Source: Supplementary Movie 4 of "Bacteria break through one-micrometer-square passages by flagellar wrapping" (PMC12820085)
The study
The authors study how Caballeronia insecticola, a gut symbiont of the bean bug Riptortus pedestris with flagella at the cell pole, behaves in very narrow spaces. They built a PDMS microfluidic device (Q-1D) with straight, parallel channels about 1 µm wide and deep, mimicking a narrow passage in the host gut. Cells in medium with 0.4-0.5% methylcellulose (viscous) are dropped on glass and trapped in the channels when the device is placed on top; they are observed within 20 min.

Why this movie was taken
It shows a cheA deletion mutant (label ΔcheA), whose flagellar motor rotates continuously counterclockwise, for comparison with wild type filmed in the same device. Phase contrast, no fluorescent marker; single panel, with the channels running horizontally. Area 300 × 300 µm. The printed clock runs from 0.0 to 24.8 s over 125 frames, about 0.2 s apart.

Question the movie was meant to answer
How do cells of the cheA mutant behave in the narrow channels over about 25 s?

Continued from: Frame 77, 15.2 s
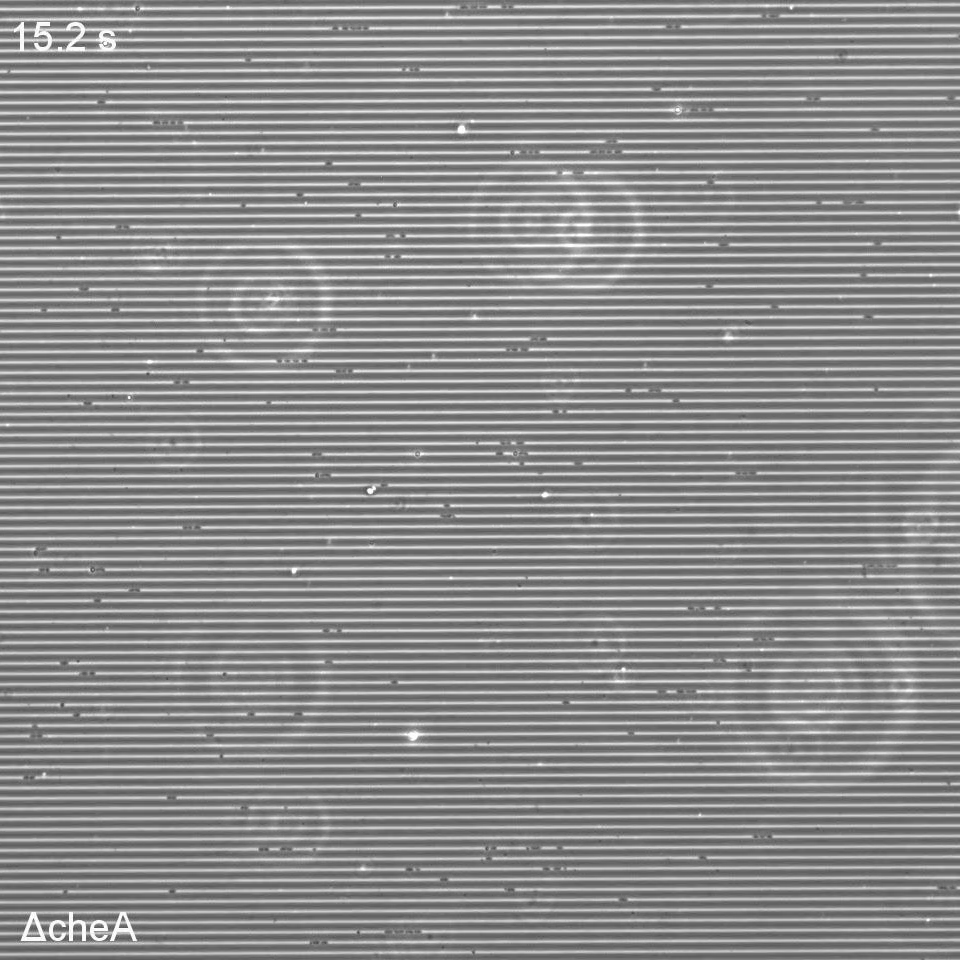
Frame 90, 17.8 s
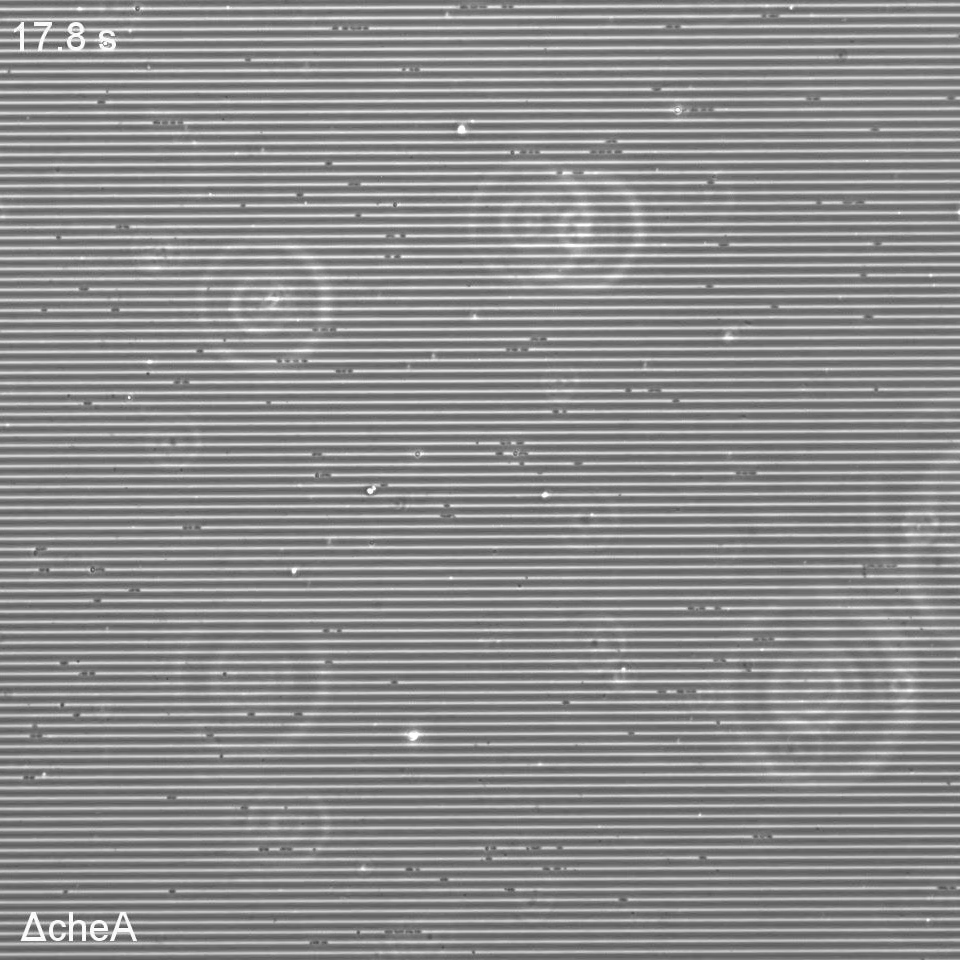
The ΔcheA cells remain stalled for another 2.6 s. The lone rods and end-to-end rows stay within about 0.1 µm of their places, so net creep is below roughly 0.04 µm per second, with no release, reversal or change in spacing within rows.

The cells also stay phase-dark, so they have kept their dense contents and are not visibly lysing as they sit in the channels. That makes gross cell damage a less likely reason for the stall, though an intact cell can still have lost the ion gradient that powers its motor. Adhesion also deserves a closer look, because it need not be unrelated to the genotype: in Helicobacter pylori, counterclockwise-biased mutants including ΔcheA attach more and start biofilms more readily [PMC11237671]. If something similar held here, the locked motor could help pin the cells to the wall as well as deprive them of reversal. A jammed motor locked counterclockwise remains plausible, and the two could act together.

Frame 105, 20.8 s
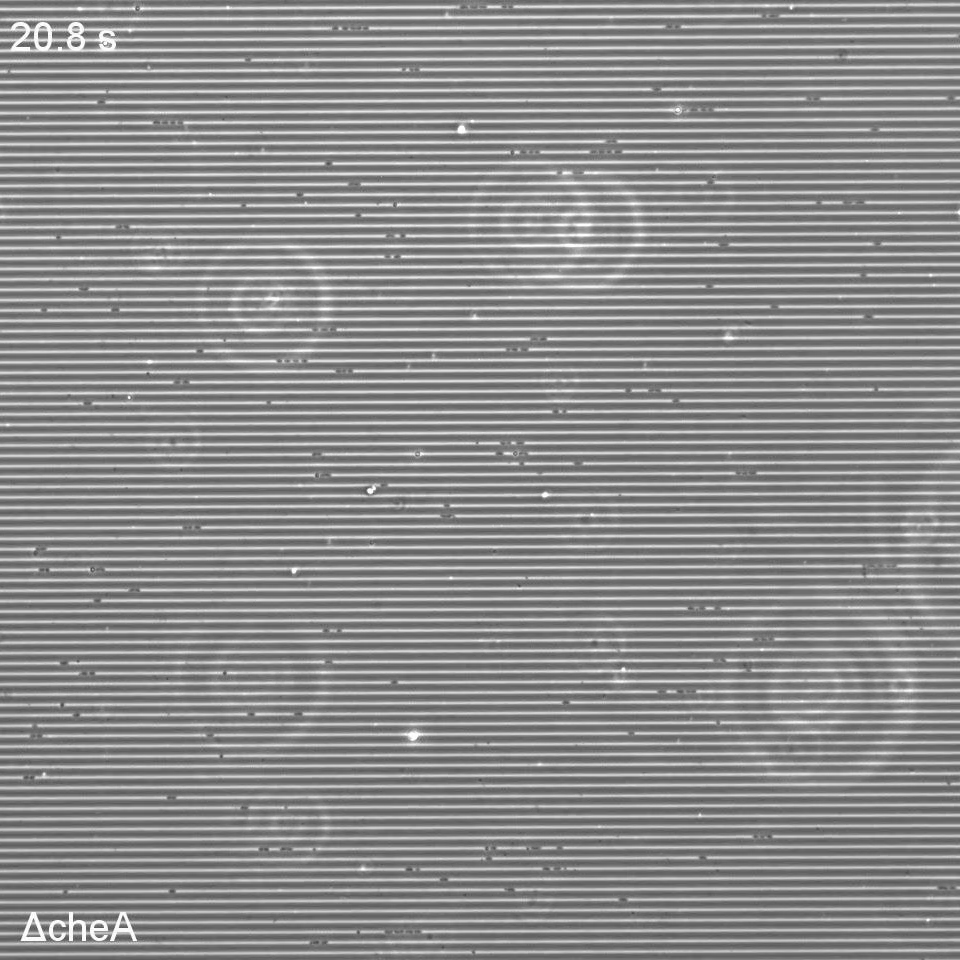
The ΔcheA cells remain stalled for another 3.0 s. The lone rods and end-to-end rows stay within about 0.2 µm of their places, so net creep is below roughly 0.06 µm per second, against a few micrometres per second for running wild type in such channels. No cell is released or reverses, and spacing within rows is unchanged. The one exception is a small round dark body beside a channel wall, which shifts across the channel by about 0.2 µm without moving along it; it is too small to identify as a cell.

A weak, steady counterclockwise push would add up in one direction over seconds, so any thrust these cells make does not exceed what the channel resists. Their stillness also bears on how they are held. A loose, unpowered rod should wander more the longer it is watched, even in viscous methylcellulose between close walls, yet almost every cell has stayed put to within about a tenth of a micrometre. That probably means the cells are wedged or stuck, and not simply drifting with idle motors, though the drag in these channels is not known well enough to be sure.

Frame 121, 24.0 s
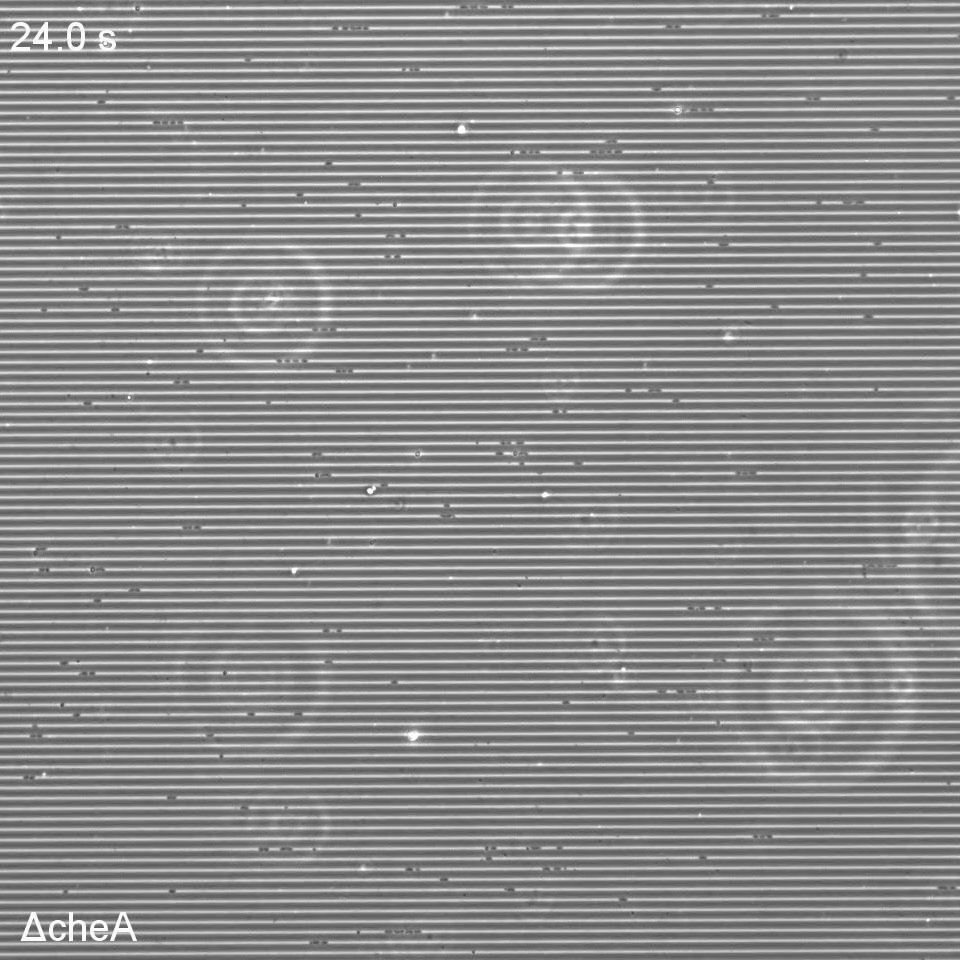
The ΔcheA cells near the end of the movie as they began it, stalled in their channels. Over these 3.2 s, the lone rods and end-to-end rows hold their places to within about 0.2 µm, so net creep is below roughly 0.06 µm per second, with no run, reversal or change in row spacing.

Across about 24 s, then, neither lone cells nor rows have escaped. Swimmers leaving the view before filming would not easily explain this, because any still moving in the same channels should occasionally enter the field, and none does. In the study's wild-type movie, by contrast, about three quarters of the cells leave their places within the same 25 s. Labelled flagella in other movies of the study suggest why: a wild-type cell travels with its flagella largely wrapped over the body, whereas a ΔcheA cell keeps its turning bundle trailing behind and comes to a stop. The simplest reading is that counterclockwise-only rotation cannot keep cells travelling here, probably because they cannot switch to clockwise and wrap. This movie alone does not prove that mechanism, and the flagellar comparison rests on single cells.

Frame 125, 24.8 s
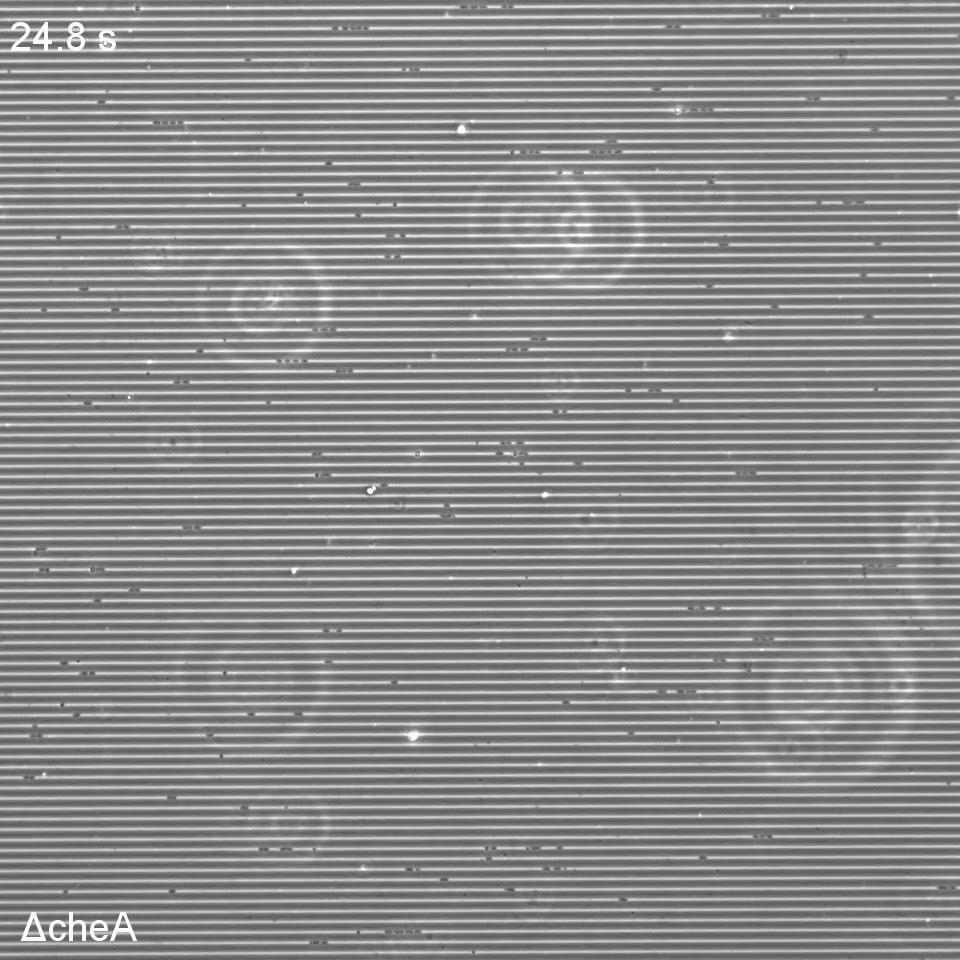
The ΔcheA cells stay stalled to the final frame. Over this last 0.8 s, no lone rod or end-to-end row shifts visibly, and no cell darts out and returns between one 0.2 s frame and the next. The interval is too short to tighten the limit on creep.

The cell bodies do not rock either, but that says little about the motors. A turning flagellum makes the body counter-rotate, and a rod spinning about its long axis in a snug channel would look almost unchanged, especially at five frames per second. A stalled ΔcheA body can indeed hide a working motor: the one filmed with labelled flagella in the same kind of channel keeps turning its bundle after it has stopped.

So over about 25 s the mutant population shows no travel, reversal or escape, while wild type in the same kind of device mostly moves. The favoured reading is that counterclockwise-only rotation leaves cells unable to progress or back out here, probably because they cannot switch into the wrapped mode. Idle motors in some cells, or adhesion made stronger in the mutant, remain possible.

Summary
*Caballeronia insecticola* swims with polar flagella. In well-studied bacteria, CheA phosphorylates CheY, which switches the motor to clockwise. ΔcheA motors are locked counterclockwise, which in a polar swimmer usually means pushing the cell from behind. In other work on this species, clockwise rotation allows flagella to wrap around the body and drive it the other way, so the mutant probably lacks that option.

In channels about as wide as the cells, the mutant was already stalled at 0.0 s, both as lone rods and as end-to-end rows of about two to five. No cell ran, reversed, or joined or left a row at any time up to 24.8 s. About 130 cells and rows ended within 0.3 µm of where they began, nearly all within 0.1 µm, so net creep was below roughly 0.01 µm per second. Cells stayed phase-dark, with no visible lysis. Wild type in the same kind of device, in another movie of the study, behaves very differently: about three quarters of its cells leave their places within 25 s, running at a few micrometres per second, and many reverse.

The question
The ΔcheA cells stay essentially stationary for the whole 25 s. The clearest evidence is the match between 0.0 and 24.8 s: the same rows, with the same gaps, sit in the same places, and lone cells with open channel ahead have not advanced. The only change is a small round dark body, too small to identify as a cell, that shifts about 0.2 µm across its channel at around 18 s.

The movie answers how the cells behave clearly, and why they do so only partly. It cannot show whether motors turn or when the stall began. Other movies of the study narrow the cause. Wild type moving makes confinement and viscosity alone a poor explanation. One ΔcheA cell with labelled flagella creeps about 1.2 µm, then stops while its bundle keeps turning behind it, so a powered motor can be stalled in this way; a wild-type cell travels with its flagella largely wrapped over the body. These are single cells, so a complemented mutant and labelled flagella in many cells are still needed.

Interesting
Cells often sit in end-to-end rows although most channel length is empty. They could be queues formed before filming, unseparated daughters, or cells loaded together. I am confident of the rows, not of their origin. Filming from loading and mixing two differently labelled mutant populations would help: mixed rows would argue against daughters.

Arrest is uniform, with no motile minority, and Brownian drift is barely detectable, which suggests that cells are wedged or stuck and not simply idle. Adhesion could itself follow from the genotype: in Helicobacter pylori, counterclockwise-biased mutants including ΔcheA attach more readily [PMC11237671]. I am sure of the stillness and unsure of the cause. Compare a flagella-less mutant, gentle flow to dislodge cells, and lower methylcellulose or wider channels.

The complete arrest contrasts with the host, where a cheA insertion mutant arrives late and competes poorly but eventually fills the crypts about as well as wild type [PMC13689054]. The gut passage may be less restrictive than these channels, or a few cells may be enough. Tracking ΔcheA cells inside the passage would tell.

